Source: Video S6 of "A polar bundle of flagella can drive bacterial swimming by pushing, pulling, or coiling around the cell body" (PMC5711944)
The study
The authors label the flagella of P. putida, a rod-shaped bacterium with a tuft of several helical flagella at one cell pole, and film swimming cells at high speed to see how the flagella are arranged and move during swimming.

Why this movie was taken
It is one of the example recordings of individual swimming cells. The strain is P. putida KT2440 FliC S267C, whose flagellin carries an added cysteine so that Alexa 488 C5-maleimide can stain the filaments. Bright signal reports flagellar filaments; the cell body is often also slightly stained, to a degree that varies from cell to cell. Single-panel greyscale widefield fluorescence, recorded close to the microscope cover slip, so cells can move in and out of focus. The clip was cropped in space and time from a larger recording. It has 330 frames; frame rate, clock and scale bar are not given for this file (the camera ran at up to 100 frames per second at full field, faster with smaller fields).

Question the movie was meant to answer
Where are the flagella relative to the cell body and the direction of travel, and do their arrangement and the cell's movement stay the same or change over time?

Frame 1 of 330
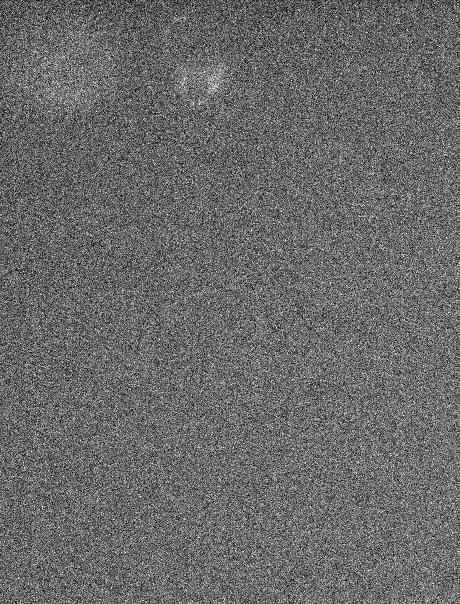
Pseudomonas putida swims by rotating a tuft of several helical flagella anchored at one cell pole. Each filament is a stiff polymer of flagellin, joined by a flexible hook to a rotary motor in the envelope, which in pseudomonads is driven by ion flow across the inner membrane. When the motors turn together, the filaments can form a bundle whose rotation produces thrust, while the body counter-rotates to balance the torque. In other polarly flagellated bacteria, a bundle can push from behind, pull from the front after the motors reverse, or wrap around the body. Because the dye binds the cysteine added to FliC, the filaments themselves are visible, so the movie can test which arrangement accompanies each direction of travel and whether a cell switches between them.

At this moment no cell can be read that way. Two patches of label lie near one edge of the field: one is a broad, faint haze, probably a stained cell well out of focus, and the other is smaller and brighter, probably a cell or its filaments nearer the focal plane. Neither resolves into a body or a helix, and the rest of the field shows no distinct cell. Pole, bundle state and swimming direction therefore remain unknown, and a single frame cannot show whether either is moving.

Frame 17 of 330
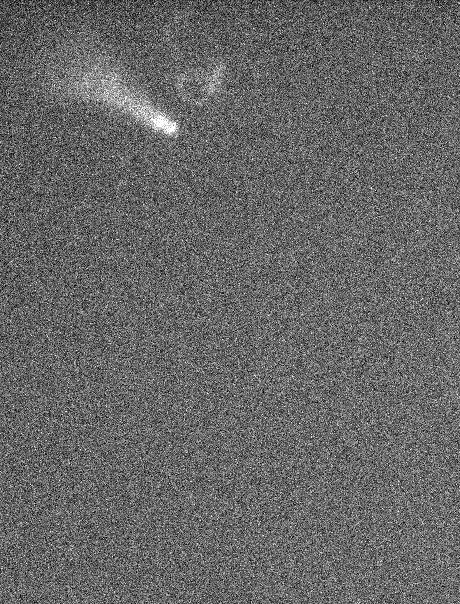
The broad haze was a swimming P. putida cell, which has now come up to the focal plane with one end leading. That end has sharpened into a compact, bright tip, while the rest of the cell still spreads into a widening blur behind it. The cell is therefore tilted in depth, its front nearer to focus than its rear; the cone shape reflects this tilt, not splayed filaments. The tip advances steadily along a gently bending path with no stop or reversal, so the motors are probably delivering sustained thrust in one mode.

The tip could be a stained body pushed by a trailing bundle, but a leading or wrapped tuft would also be bright there, and no helix is resolved yet to decide.

The smaller patch stays in place as a faint, open loop with one brighter side, probably a detached filament or a cell stuck near the glass, rather than a swimmer.

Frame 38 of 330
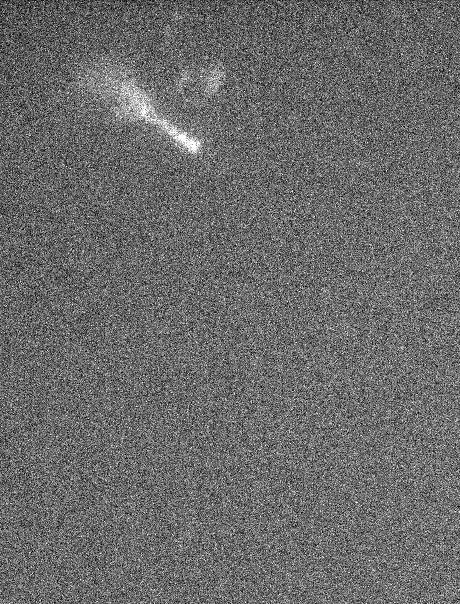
The swimmer has nearly stopped: its leading end advances only briefly beyond its last position, then creeps and holds almost in place, so the steady run noted earlier did not last. Two bright spots near the tip keep almost the same orientation over the last several frames, so the cell is hardly rolling about its long axis. Because the body counter-rotates against its flagella, little rolling suggests that the motors have slowed. Contact with the glass, or remaining motion in depth, could contribute to the halt.

Meanwhile, more of the cell comes into focus behind the tip, as a narrow segment that leads back into a broad haze. The segment stays straight while it swings, and a sharp bend appears where it meets the haze, then relaxes. A stiff, rod-shaped body in front, joined by flexible hooks to a tuft at its rear pole, would hinge in this way. This favours flagella that trail and had been pushing; the filaments themselves are still too blurred to confirm it.

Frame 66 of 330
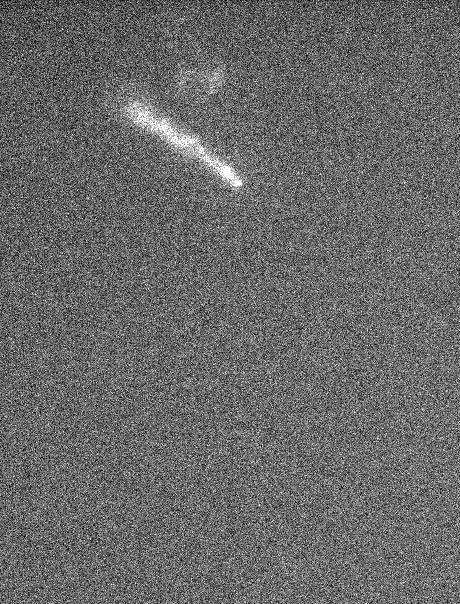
The swimmer has resumed its run in the same direction with the same end leading, so the near-halt was a pause and not a reversal. While the tip is still held up, the rear part swings out at an angle to the straight front segment, and strands fan out from a broad knot at their junction, about a third of the way back from the tip. The two parts then realign, and the tip advances at a steady pace while the spots near it swing quickly from side to side again. The motors probably slowed, letting filaments splay, and then re-formed the bundle as they turned together again and the body resumed rolling.

The front segment stays straight while the bend and the fan lie behind it. The front is therefore most likely a stained body, and the broader, changing rear a tuft joined to its rear pole by flexible hooks, which pushes when it rotates as a bundle. The helix is not yet resolved, so this still rests on where the cell hinges.

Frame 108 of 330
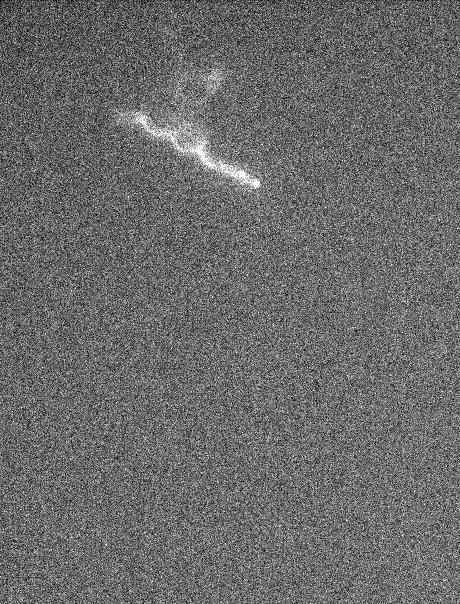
The rear two-thirds of the cell now resolves into a helical flagellar bundle, which settles the main ambiguity. Several regular turns run back from about a third of the way behind the tip, while the leading third stays a smooth, straight rod with bright spots at its tip, as expected of a stained body. The tuft therefore sits at the rear pole, and the body has led the forward movement as the flagella pushed.

The resumed run did not last: the tip advances a little, then halts for most of the interval, ending with a small swing of the cell's axis. Meanwhile the bundle loosens. An open loop appears near the body–bundle junction, closes again, and later a fainter arc stands off beside the brighter helix, probably one or more filaments separating from the rest. Late in the interval the helix keeps nearly the same outline from frame to frame and the tip spots stop swinging, so neither bundle nor body is turning much. The motors have therefore probably almost stopped, which would explain both the splaying and the lost thrust. The bundle has not moved to the front or wrapped the body, and no backward run is seen.

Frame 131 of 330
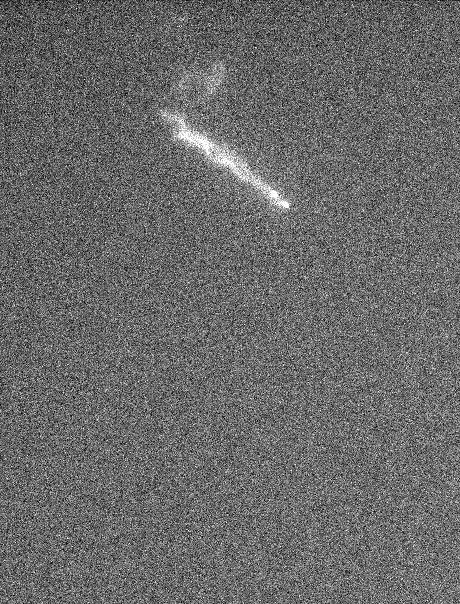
The filaments have drawn back together, and the cell is advancing again with the same end leading. Almost at once, the open helix and its separate arc collapse into one nearly straight, compact band. The tip then moves steadily along this axis, while the stationary loop nearby rules out drift of the whole field. The two spots near the tip swing from side to side again and the band's outline changes from frame to frame, so body and bundle are both turning. The motors are therefore probably running together again, so the filaments work as one unit; the smooth outline may partly be a fast helix blurred within each exposure.

A short, thin end still kinks behind the band, probably the free ends of the longest filaments. The band is broader than the leading third and begins abruptly behind it, which fits a helical bundle that starts at the rear pole of a straight body and pushes it. The halt thus ended with the bundle still behind the body and no change of swimming mode.

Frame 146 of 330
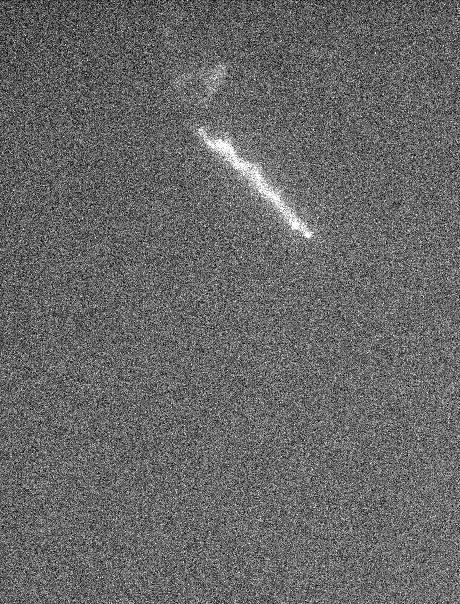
The re-formed bundle keeps working as one unit, and the cell continues its run with the same end leading. The tip and the rear end advance together, without a visible pause or reversal, while the whole axis gradually swings by about ten degrees, so the path curves. Near glass, counter-rotation of body and bundle is known to make other swimming bacteria curve, which could explain this turn; uneven thrust from the tuft is another possibility.

The thin rear end alternates between a hook, a faint blur and a short point, and the oblique ripples along the bundle shift from frame to frame. Both fit filaments that are turning, with their loose ends sweeping around the axis. Two bright spots near the leading tip keep their spacing while the line between them swings across the axis, so they probably belong to the body, which rolls as the filaments turn. The ripples stop at the rear of the narrow leading third, as expected of a bundle that trails the body.

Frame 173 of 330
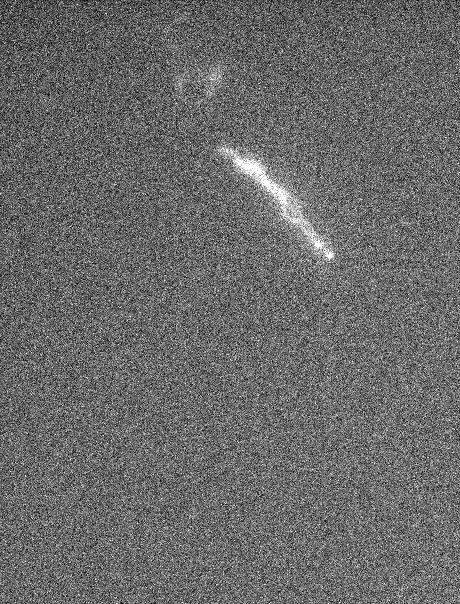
The cell goes through another cycle of unbundling and re-bundling, and its progress follows the filaments. First the compact band opens into at least two helical strands that cross and enclose gaps, while the tip almost halts. The rear ends then part completely: a thin filament with several regular turns stands off from a broader, hazier strand. Throughout this stop the strands change shape only slowly and the two tip spots drift little, so the motors have probably almost stopped turning. The strands then blur, close up within a few frames, and the tip resumes its run with the same end leading.

The strands fan out from a point about a third of the way back from the tip, while the leading third, with its two bright spots, remains single and straight. This is a body with a tuft of several flagella at its rear pole: once rotation no longer holds them together, each filament relaxes to its own helix. The cell's total length is similar before and after, and the bundle re-forms in the same place, so the stop did not lead to a switch of swimming mode. A motor reversal too brief to move the cell cannot be excluded.

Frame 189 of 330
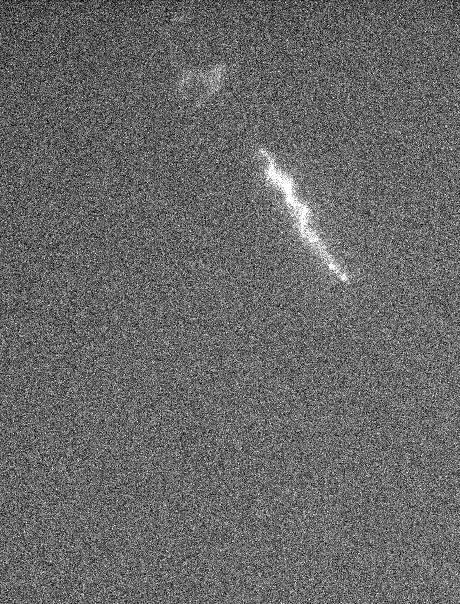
The re-formed bundle holds together and drives an uninterrupted run, with the same end still leading. The tip advances in small, even steps while the rear sweeps sideways, turning the axis by roughly another ten degrees. Total length hardly changes, so this is mostly rotation in the plane of the glass rather than tilting. Coherent filament rotation close to the surface would explain the curved path, although lopsided thrust remains possible.

The thin rear end repeatedly changes between a hook or point and a short blur, while kinks shift along the bundle. This continues the pattern expected of a turning helix, but filaments turning faster than they are sampled could look the same in either direction, so rotation sense cannot be read directly.

The two bright spots stay at the tip and keep their spacing as they swing across the axis. The leading third is narrower and dimmer than the rippled part behind it, which fits a faintly stained body ahead of a helical bundle that sweeps out a wider path and holds most of the label.

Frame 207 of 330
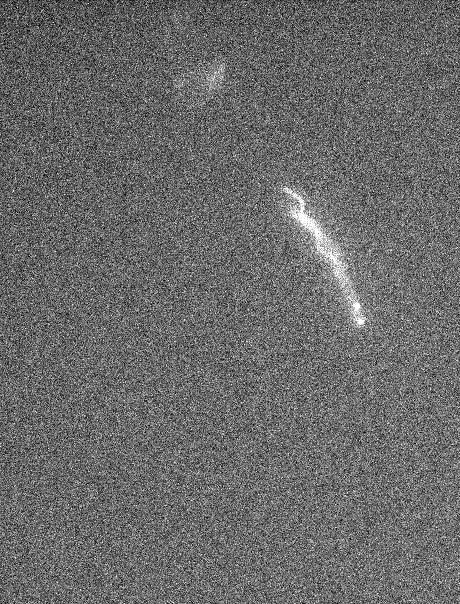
The bundle stays coherent and the cell keeps running with the same end leading, with no stop, reversal or renewed splaying. The tip's steps are even or slightly longer than before, so thrust appears sustained. The leading end keeps turning the same way, but total length barely changes.

The whole cell seems to be turning about its long axis. The rear end passes through point, blur and hook, while the line joining the two tip spots swings from one side of the axis to the other about once every four to five frames, at constant spacing. This is the counter-rolling expected of a body driven by a turning bundle, although sparse sampling could hide a faster rate and leaves its sense unknown.

By the end, one thin, kinked filament projects clearly beyond the abrupt rear of the broad band, which now bends gently. The bend lies behind the straight leading third, so it belongs to the filaments and not to the body. The step is probably where shorter filaments of the trailing bundle end and a longer one continues.

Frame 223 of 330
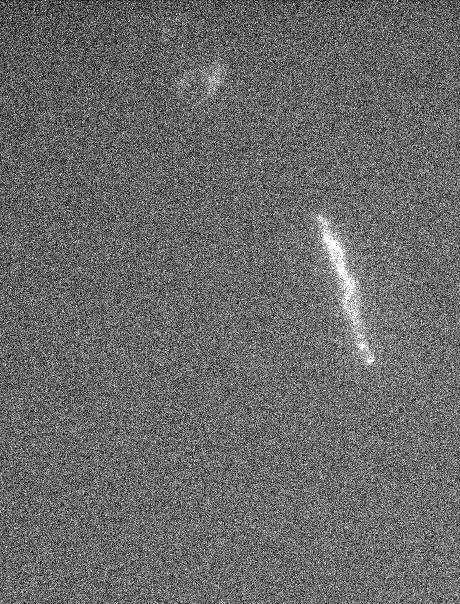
The bundle stays coherent, and the cell continues its run in small, even steps with the same end leading and no stop or reversal. The whole axis turns about another ten degrees in the same sense at nearly constant length, so the same in-plane curving persists, probably through counter-rotation of body and bundle beside the glass.

The kinked filament behind the band does not start a new unbundling. It shortens to a faint stub, then alternates between blur, notch and point as the bend in the band straightens and small kinks change place along it. A turning helix seen at different phases explains this better than filaments leaving the bundle.

The two tip spots keep swinging together as the body rolls. The broad band's rear shoulder persists with one thin end beyond it, which fits overlapping filaments of unequal length in a bundle that trails the body.

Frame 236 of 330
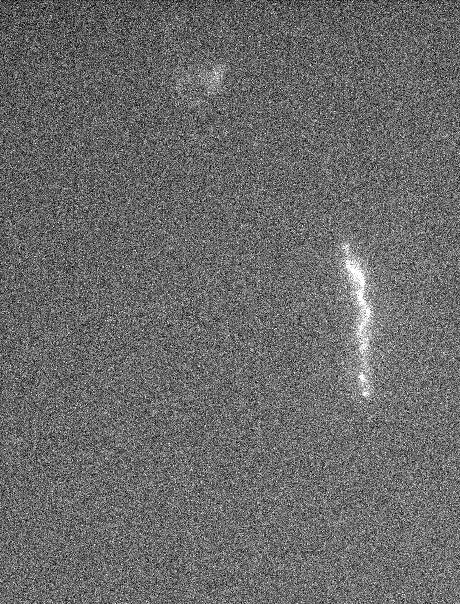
The bundle still drives the same run, but its helical form shows more openly by the end. The tip keeps advancing in roughly even steps with the same end leading, and the axis turns about another twelve degrees in the same sense at almost unchanged length, so surface-type curving continues.

Late in the interval, a short kink juts from the side of the band near its middle; the band then appears as a thinner zigzag of successive bends. The filaments may be loosening slightly, or a turning helix may have been caught at a clearer phase. No strands have parted and the tip does not slow, so this is not yet another unbundling.

The two tip spots keep swapping sides, consistent with the front rolling about the cell's long axis. Label is strongest in the rear two-thirds and weaker behind the spots, as expected of a faintly stained leading body and a trailing tuft whose filaments carry most of the dye.

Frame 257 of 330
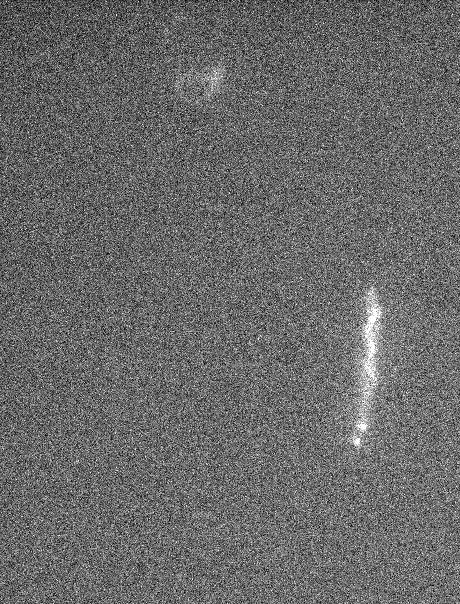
The bundle stays coherent and drives the same run, so the zigzag at the last note was a phase of the turning helix and not the start of unbundling. The band is compact again almost at once, and the tip advances in nearly even steps, covering about a third of the cell's visible length with the same end leading. The axis turns roughly another ten degrees or slightly more in the same sense, which continues the surface-type curving.

Near the end, the rear briefly looks forked: a faint filament end lies beside the brighter shoulder of the band, then realigns behind it without slowing the cell. Filaments of unequal length sweeping around the axis could explain this, as could one loosely held filament.

Behind the two tip spots, the leading part remains dim and fairly straight while kinks change position behind it. This again fits a faintly stained body with a trailing, pushing tuft.

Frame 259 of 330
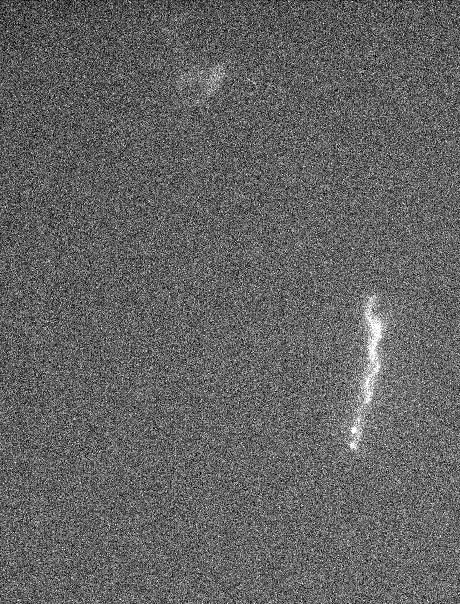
The filaments are still working together and the cell is still running with the same end leading, but the helical form of the bundle shows more openly over these two frame steps. The nearly straight band becomes a thinner zigzag of successive bends. At the rear, a kinked filament end stands off more clearly from the brighter shoulder, leaving a notch between them. The tip and the rear both advance by a small, similar step, so thrust has not visibly failed and no strands have parted along the middle.

A turning helix caught at a clearer phase explains this, as it did for the earlier zigzag. Slight loosening, if one motor lags, is also possible, and the interval is too short to separate the two. The two tip spots swing relative to the axis again, consistent with the body rolling. The bends stop short of the dim leading part, as expected of a body ahead of its tuft.

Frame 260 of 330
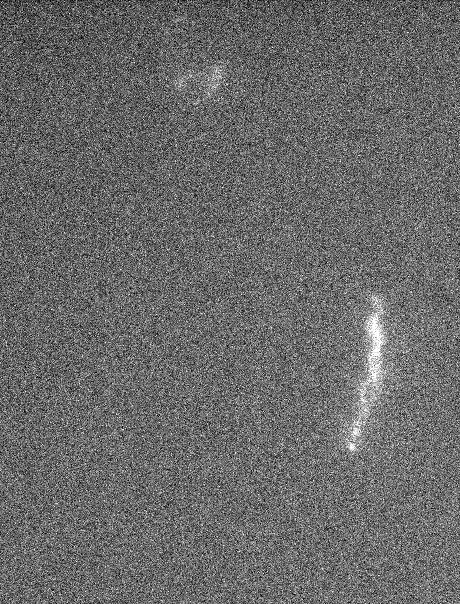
Within one frame step the bundle goes from a clear zigzag to a smooth, broader band, so the filaments were not starting to come apart. The kinked rear end, which stood off behind a notch, becomes a short blur in line with the band, and the tip creeps forward slightly with the same end leading.

So quick a change is typical of this run, in which the bundle's outline is different in almost every frame. A tuft of several helical filaments turning through a large part of a revolution between frames would do this: bends are sharp when the filaments overlap in phase, and smear when they are offset or sweep further during the exposure. A small change in focus could contribute. Forward speed does not drop, so a motor slowdown need not be invoked.

The more forward of the two tip spots stays distinct while the other merges into a hazy streak, consistent with the body rolling. Haze covers much of the dim leading part in this frame and briefly hides the outline of the body.

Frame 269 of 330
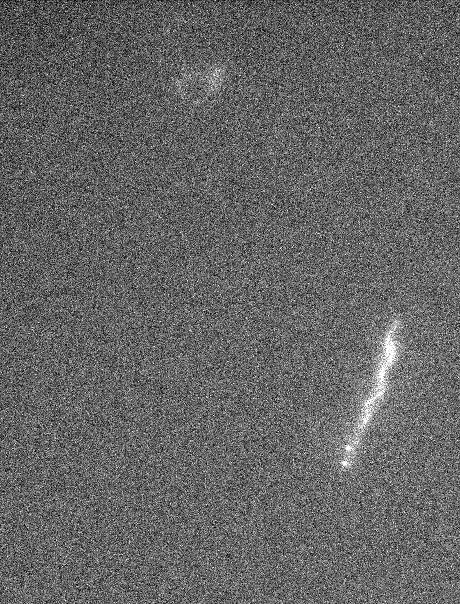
The bundle remains coherent and keeps propelling the cell with the same end leading. The tip advances in small, nearly even steps, about an eighth of the cell's length in all, while the axis turns roughly another ten degrees in the same sense at almost constant length, so the surface-type curving persists.

Early on, one strand bows out just behind the dim leading part and encloses a small gap, which closes within a couple of frames without halting the tip. A filament briefly loose near the tuft's base could do this, where the filaments leave the rear pole of the body; it shows more than one strand in the bundle. The band then alternates between kinked, smooth and zigzag forms while progress barely changes, as changing overlap among turning filaments would produce.

Both tip spots are distinct again and swing from one side of the axis to the other, consistent with continued rolling of the body.

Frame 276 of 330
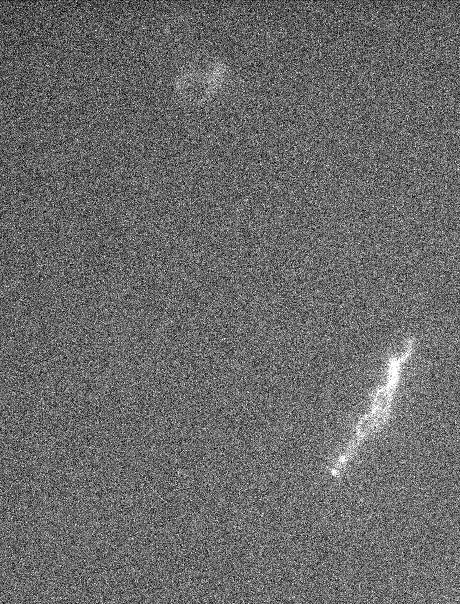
The bundle opens briefly near its base while the cell slows but does not stop. At first the bundle stays compact and the tip advances in small, fairly even steps. Then a kink appears just behind the dim leading part, opens into a small loop, and within another frame or two widens into two strands enclosing gaps along the front of the bundle. Over those frames the tip falls to roughly half its usual pace, while the axis still swings, by up to about ten degrees in all at nearly constant length.

Unlike the brief gap in my last note, this opening grows from frame to frame. A short dip in motor torque, or motors that lose synchrony for a fraction of a turn, could let filaments part and weaken the thrust. The strands have not parted all the way to their rear ends, and the filaments have not frozen in place, so this is milder than the earlier stops.

The strands part behind the dim leading section, which stays straight with its two spots, as expected of a tuft rooted at the rear pole of a leading body.

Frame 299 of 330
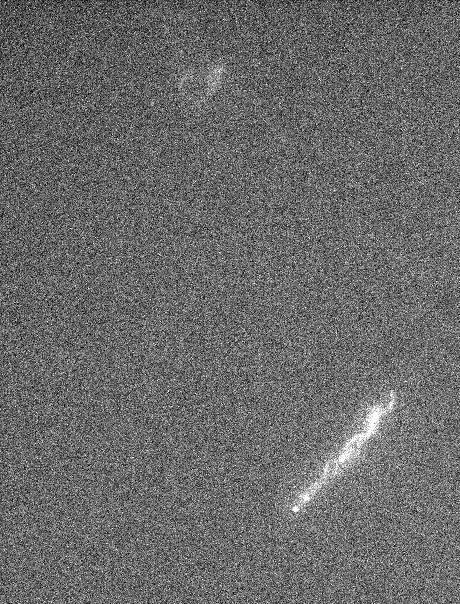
The filaments draw back together and the cell keeps running, so the opening near the tuft's base did not become a stop. The two parted strands first merge into one kinked strand, then into a nearly straight, compact band. Meanwhile the tip advances in even steps with the same end leading, covering about a third of the cell's visible length, and the axis turns another ten degrees or so in the same sense. The tuft apparently tolerates brief parting of strands without losing thrust for long.

Late in the interval the band becomes a zigzag again, with a kinked end behind its shoulder and a small gap just behind the dim leading part, yet the cell does not slow. Gaps have now opened repeatedly at this place, which probably marks the tuft's base, where filaments leave the rear pole of the body side by side before they join the bundle. The two tip spots swing across the axis every few frames, consistent with continued rolling of the body.

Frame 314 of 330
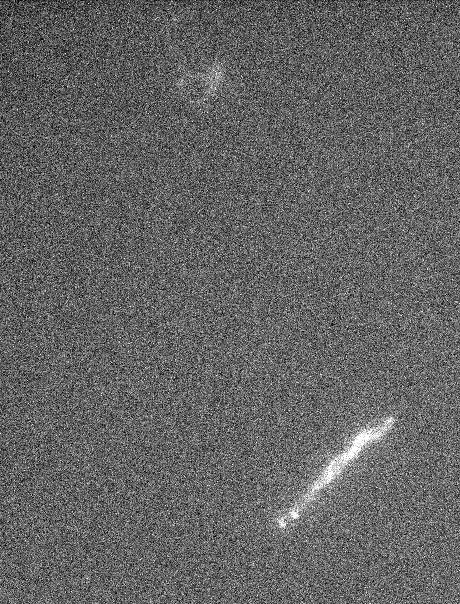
The cell slows almost to a stop and begins to move again, and its rotation slows with it. The tip, with the same end still leading, advances only about an eighth of the cell's length, mostly early on; it then nearly halts for several frames and starts to gain again just before the end, after a turn of several degrees in the usual sense.

The two tip spots still swing across the axis, but one swing now takes roughly twice as long as in the preceding run, so the body is rolling more slowly. The filaments change in step: as the cell slows, the compact band with its kinked end opens into a clear zigzag with small gaps near the tuft's base, its outline changes less from frame to frame than before, and then it closes to a smooth, tapered band. A brief drop in motor torque or speed explains slow rolling, slow filaments and lost thrust together; stronger drag against the glass could add to it. Strands do not part widely and no backward run is seen.

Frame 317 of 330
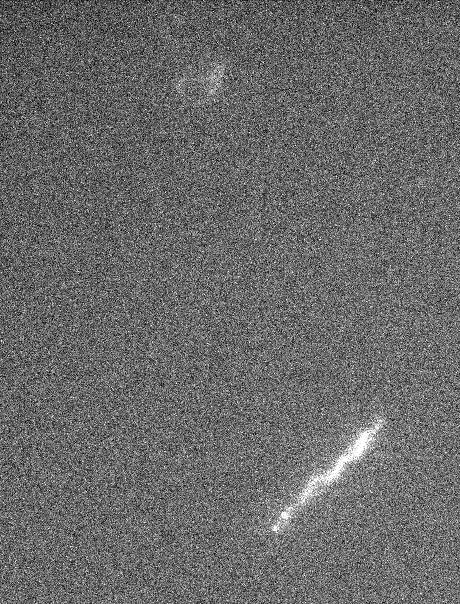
The cell picks up its run again without reversing, so the near-standstill in my last note was a brief slow phase and not the start of a backward run. Tip and rear move forward together in small steps, with the same end leading. The tip covers only about a twentieth of the cell's length, but in three frame steps that is close to its usual pace. The axis hardly turns.

The filaments keep turning as one bundle: the smooth band first bulges behind the dim leading part, then carries a hooked free end beside its rear shoulder, and finally becomes a zigzag, with no strands parting. Such quick changes of outline return together with the speed, and the two tip spots swing fast across the axis again. Body and filaments are therefore turning quickly once more, so the motors have probably recovered their torque. The bundle still trails the straight leading body, so the slow phase ended without a change of swimming mode.

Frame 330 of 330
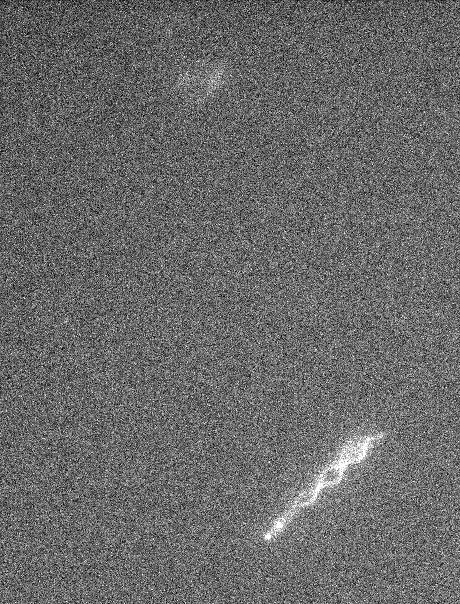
The cell ends the clip in another slow phase, and this time the filaments and the rolling slow with it strongly. At first the bundle still changes quickly, from kinked to smooth and blurred, while the tip advances in its usual small steps and the two tip spots swing. Over the last half of the interval the tip gains almost nothing along the axis and the cell drifts slightly sideways. Strands part into a crossing pattern around a gap near the middle that stays open to the end, while the free rear end swings only gradually and the spots hold nearly the same orientation.

Motors that slow together would explain this better than surface drag alone: without rotation, the filaments no longer hold one another in a tight bundle. No backward run is seen before the clip ends.

The crossing strands begin behind the straight, dim leading third and do not reach its tip, so they are separated filaments of a trailing tuft and not coils around the body. Across the movie the same end led throughout, with the tuft behind it, while speed and bundle tightness varied.

